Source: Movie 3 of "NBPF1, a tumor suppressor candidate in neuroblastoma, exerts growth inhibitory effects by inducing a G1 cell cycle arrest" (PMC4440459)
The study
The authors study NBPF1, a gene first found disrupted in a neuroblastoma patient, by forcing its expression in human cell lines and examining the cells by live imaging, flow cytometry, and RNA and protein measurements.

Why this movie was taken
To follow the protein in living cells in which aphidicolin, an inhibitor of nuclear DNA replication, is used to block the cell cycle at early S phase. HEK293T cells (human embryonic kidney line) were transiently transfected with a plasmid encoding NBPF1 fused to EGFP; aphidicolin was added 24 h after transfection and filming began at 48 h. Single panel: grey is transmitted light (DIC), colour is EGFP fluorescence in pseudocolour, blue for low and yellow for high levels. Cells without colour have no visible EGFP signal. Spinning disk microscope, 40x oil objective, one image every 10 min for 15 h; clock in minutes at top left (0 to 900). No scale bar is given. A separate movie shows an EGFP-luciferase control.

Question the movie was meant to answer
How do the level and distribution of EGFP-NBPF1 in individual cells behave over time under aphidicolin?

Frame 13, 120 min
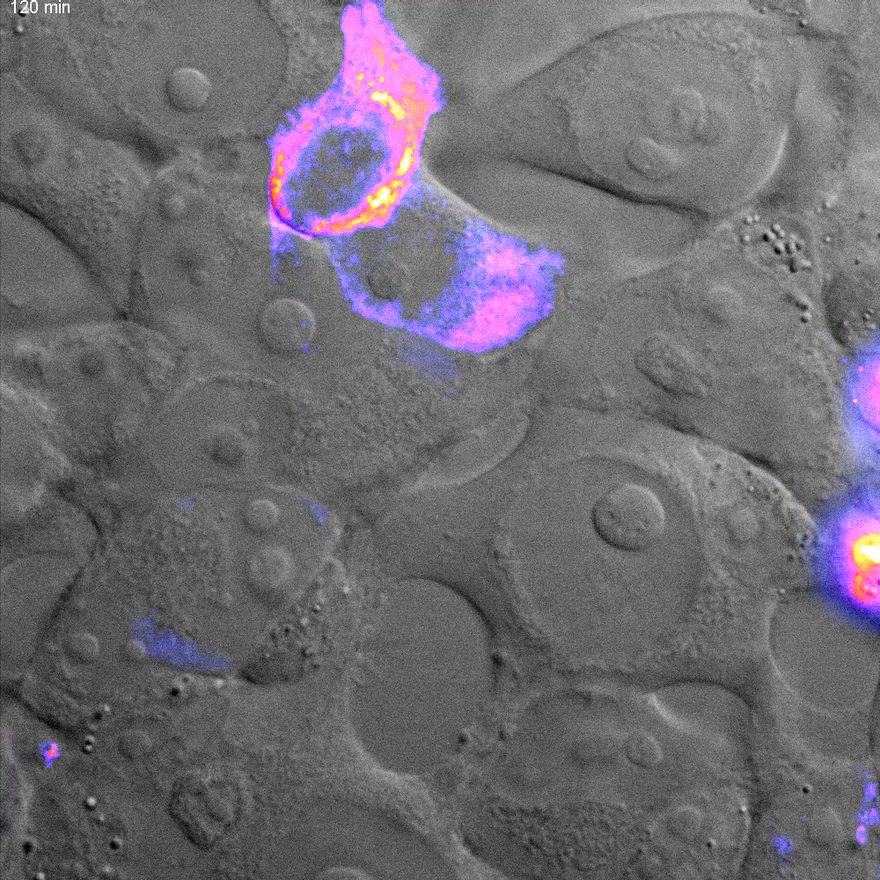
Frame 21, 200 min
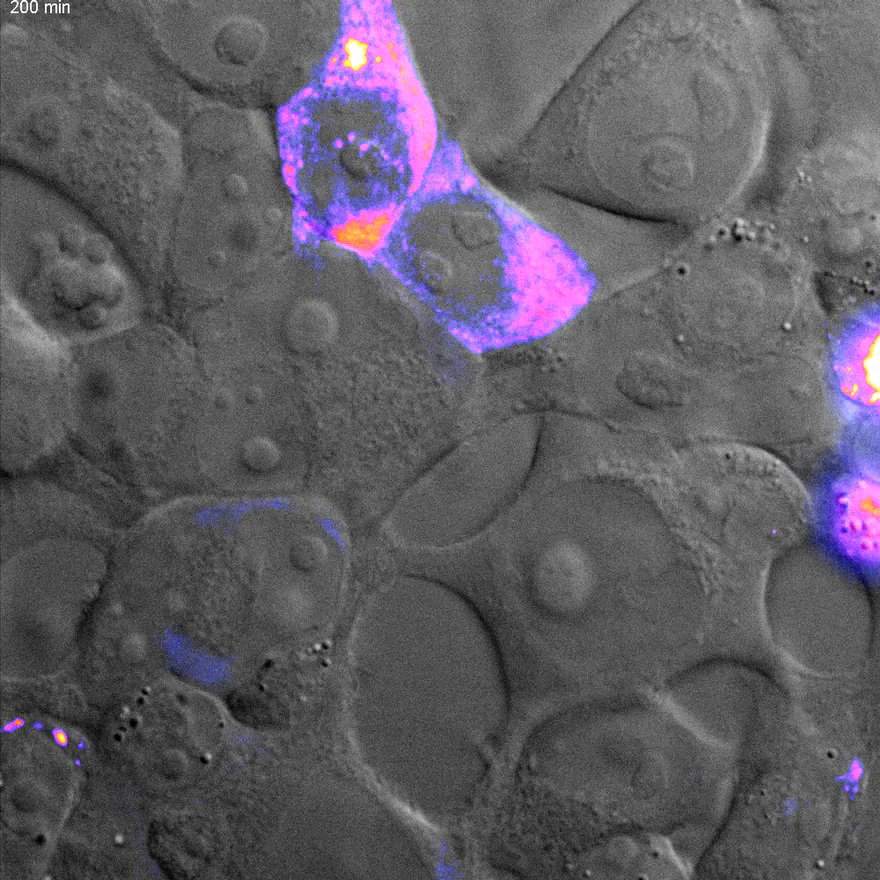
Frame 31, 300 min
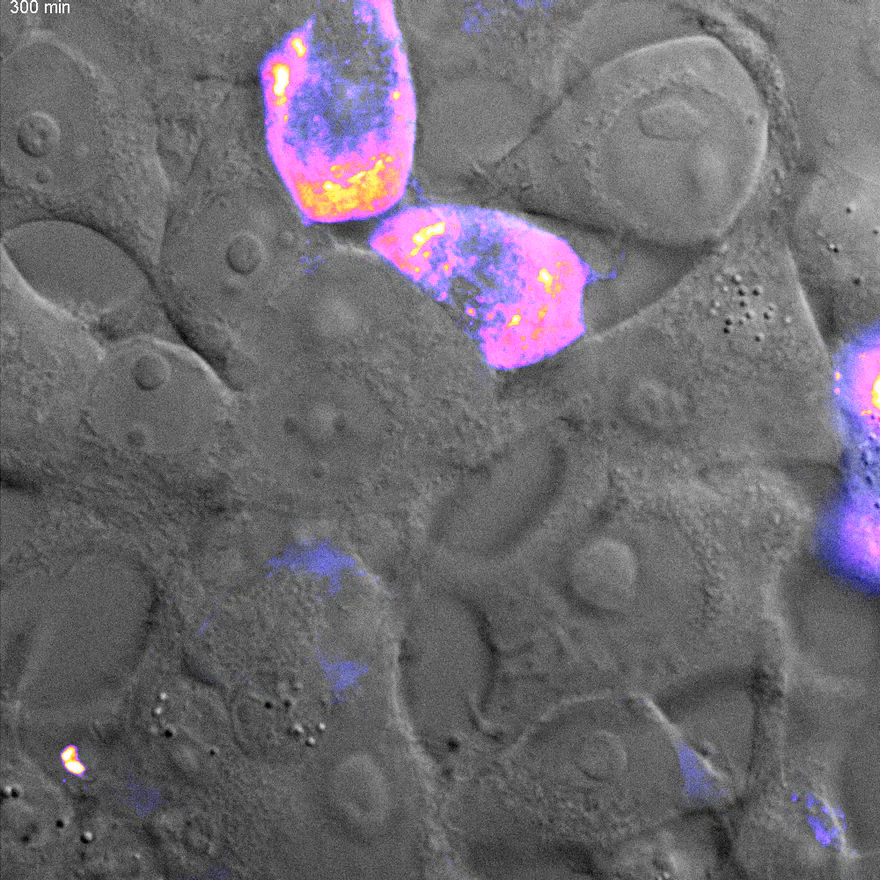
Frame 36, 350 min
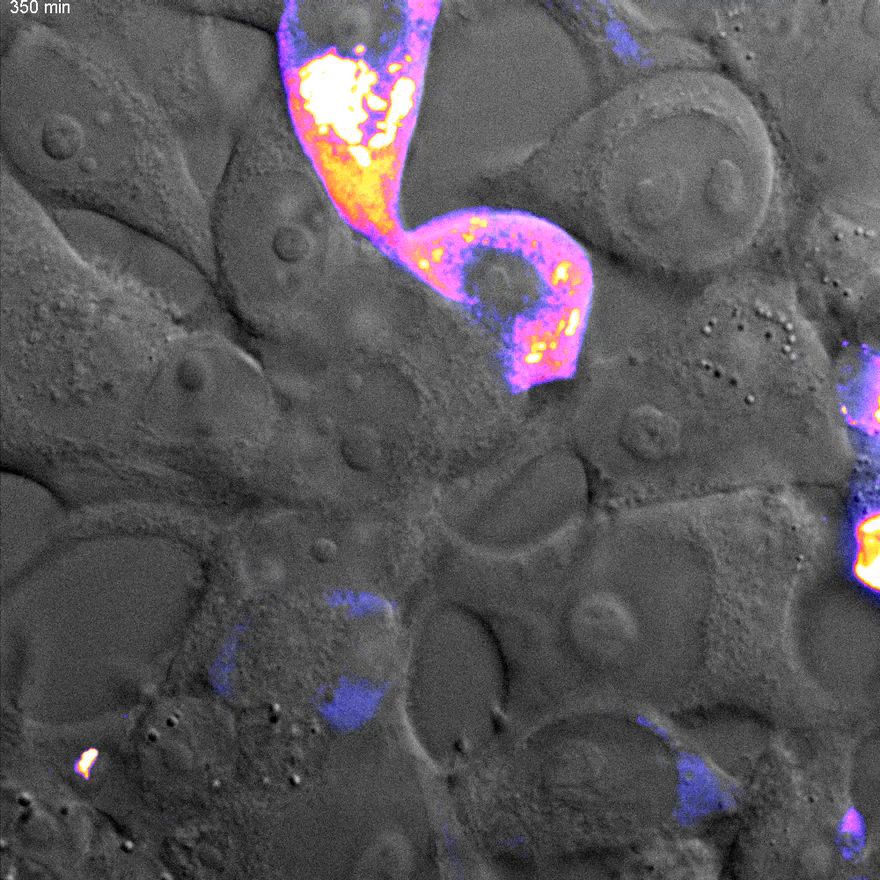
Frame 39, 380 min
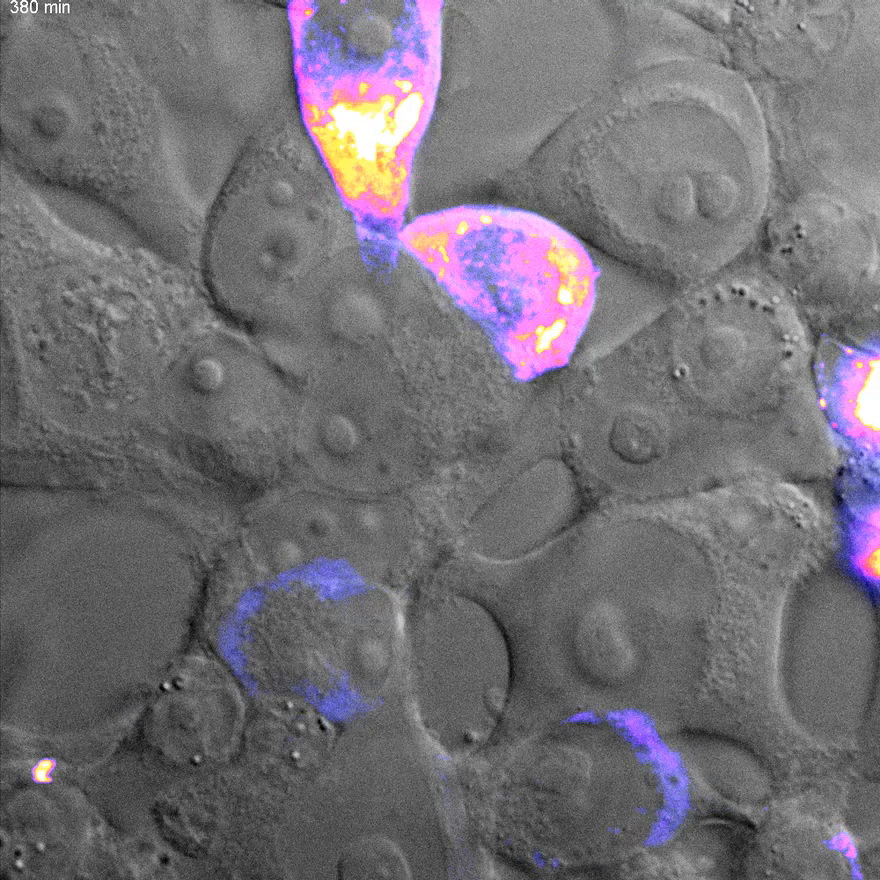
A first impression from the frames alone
EGFP-NBPF1 becomes punctate at very different diffuse levels, and the latest cells cluster at the lowest levels. Frames: the weaker neighbour fills with smooth intermediate signal for hours before foci appear at about 250 min. The lower expresser forms puncta around 460-520 min from a fainter diffuse pool. The late expresser's wedge is already granular or punctate at about 590-610 min while still very weak. Inference: one fixed concentration threshold does not fit easily. Time in aphidicolin, falling proteostasis capacity, cell thickness or a seeding event may lower the threshold. The notes proposed a threshold but did not compare the diffuse level at onset between cells.

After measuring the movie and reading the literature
NBPF1 clumps in one cell region before another
In four cells filmed under a DNA-replication blocker, the tagged protein NBPF1 began clumping at different background levels, and in what is probably a single cell one end clumped for about an hour and a half while an equally bright end stayed smooth, so brightness alone does not set when clumping starts.

A protein that clumps when overproduced is expected to do so above a set dissolved level. The first reader thought that later cells in this aphidicolin movie clump at lower levels. The limits come first: there are four cells, one optical plane and clipped colours, concentration and depth cannot be measured, and no cause can be tested.

I recovered a fluorescence index from the pseudocolour. Bright foci appear at 50, 240, 480 and 620 min, when the smooth cytoplasmic pool is 101, 84, 72 and 41. That ordering holds in four of four cells, but the level immediately around the foci is similar in the last three (26-31), and the first cell was already granular when filming began. Faint granules like the last cell's earliest ones are mostly invisible when pasted into the weaker neighbour, whose onset moves from frame 25 to 12 under a looser criterion. Part of the difference between cells is visibility.

The firmer evidence is one cell. For ten consecutive frames (580-670 min) the late expresser's left wedge contains foci in ten of ten and its right lobe in none, though their median levels are close (23-35 and 21-29) and the lobe is larger. Foci pasted into the lobe are recovered, so they would have been seen. The lobe follows 90-140 min after the wedge, depending on the criterion, and its pool has reached 89 when bright foci arise. The transmitted-light image shows one outline and one nucleus with no visible membrane between nucleus and lobe, so this is probably, not certainly, one cell.

I then asked whether first foci prefer particular places. Against randomly placed, detectable artificial foci, they lie in dimmer surroundings in only one of four cells, and there the result reverses with the criterion; in the late expresser as a whole they lie in slightly brighter ones. A general preferred zone is not supported.

Luciferase controls have almost no foci in 11 of 11 sampled frames. Without aphidicolin, one dim cell carries a bright compact mass, but its history is off-screen.

What remains is narrow: average brightness does not by itself set onset, and chance seeding or regional conditions are likelier than a threshold falling with drug time. Huntingtin studies already show that exceeding a threshold does not guarantee an inclusion and that time matters too; synthesis rate may contribute. The source paper prints both fields (Figs 2, 3) and reports the aggregates, but nothing I read or saw analyses their onset. Unsaturated z-stacks of many cells with organelle markers would decide it.

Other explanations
1. Detection, thickness and focus create the between-cell differences, about 30%. FOR: faint granules are lost in brighter cells; onset moves with criterion; brightness jumps between frames. AGAINST: bright foci are recovered by spike-in, and wedge and lobe are compared in the same frames. Depth differences between wedge and lobe remain untested.

2. Threshold falls with time in drug, about 12%. FOR: p90 at onset falls with clock time in 4 of 4 cells. AGAINST: n=4, confounded with expression history, lobe is latest with p90 89, and 1 no-drug cell is dim with a bright mass.

3. Faster synthesis gives earlier nucleation, about 8% as main cause. FOR: the lower expresser's median rises 16 to 46 in 12 frames, the weaker neighbour's 20 to 55 in 28; PMC13228454 shows flux can do this. AGAINST: does not by itself explain two regions of one cell; no synthesis measurement.

4. Wedge and lobe are two cells, about 20% (a separate question, not part of the sum). FOR: a granular unlabelled band between them early. AGAINST: continuous outline, no membrane seen, signal later continuous. Then this is ordinary cell-to-cell variation.

5. Foci are vesicles, or early grain is exclusion by organelles, about 5%. No markers, not testable.

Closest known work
Nearest: PMC8368079 (opened in passages): mutant huntingtin in yeast; a threshold concentration is needed but only 82% of cells above it form inclusions, and time to form is not strongly dependent on concentration. Same: level is not sufficient. Differs: protein, organism, usually one inclusion per cell. Left as new: NBPF1, and two regions of one probable cell differing at matched level.

PMC4440459 (source, opened in passages): same aggregates, no onset analysis.

PMC3873573 (opened in passages): Httex1 inclusions in Neuro2a depend on concentration, time and chaperones; flow cytometry, no onset or location per cell.

PMC13228454 (preprint, opened in passages): translation flux accelerates nucleation irrespective of concentration in HEK293T and yeast; other proteins.

PMC12654915 (opened in passages): hydroxyurea causes cytoplasmic aggregation foci in fission yeast by thiol stress; drug context only.

PMC3011017 (opened in passages): polyQ toxicity threshold; little overlap.

PMC6322900 (abstract opening only): small polyQ clusters form by diffusion, then assemble.

None of the searches returned a paper on NBPF1 focus onset.

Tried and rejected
- A general preference of first foci for dim, organelle-rich zones, suggested by eye: not supported; dimmer than chance in 1 of 4 cells only, and reversed there at T=25.
- Fixed falling threshold with drug time: does not fit the late right lobe.
- Noise as the source of wedge grain: rejected by the lobe at matched level.
- Generic EGFP-fusion artefact: luciferase foci near zero. Yellow patches in one collapsing luciferase cell are an exception to the paper's uniform picture.
- Whole-cell median and relative spot fraction as measures: biased by focus, clipping and dimness.
- 'Weaker cell smooth until 250 min': true only for bright foci.
- Faint early cell as a below-threshold control: index 15-18 and measurable in few frames, too weak to use.

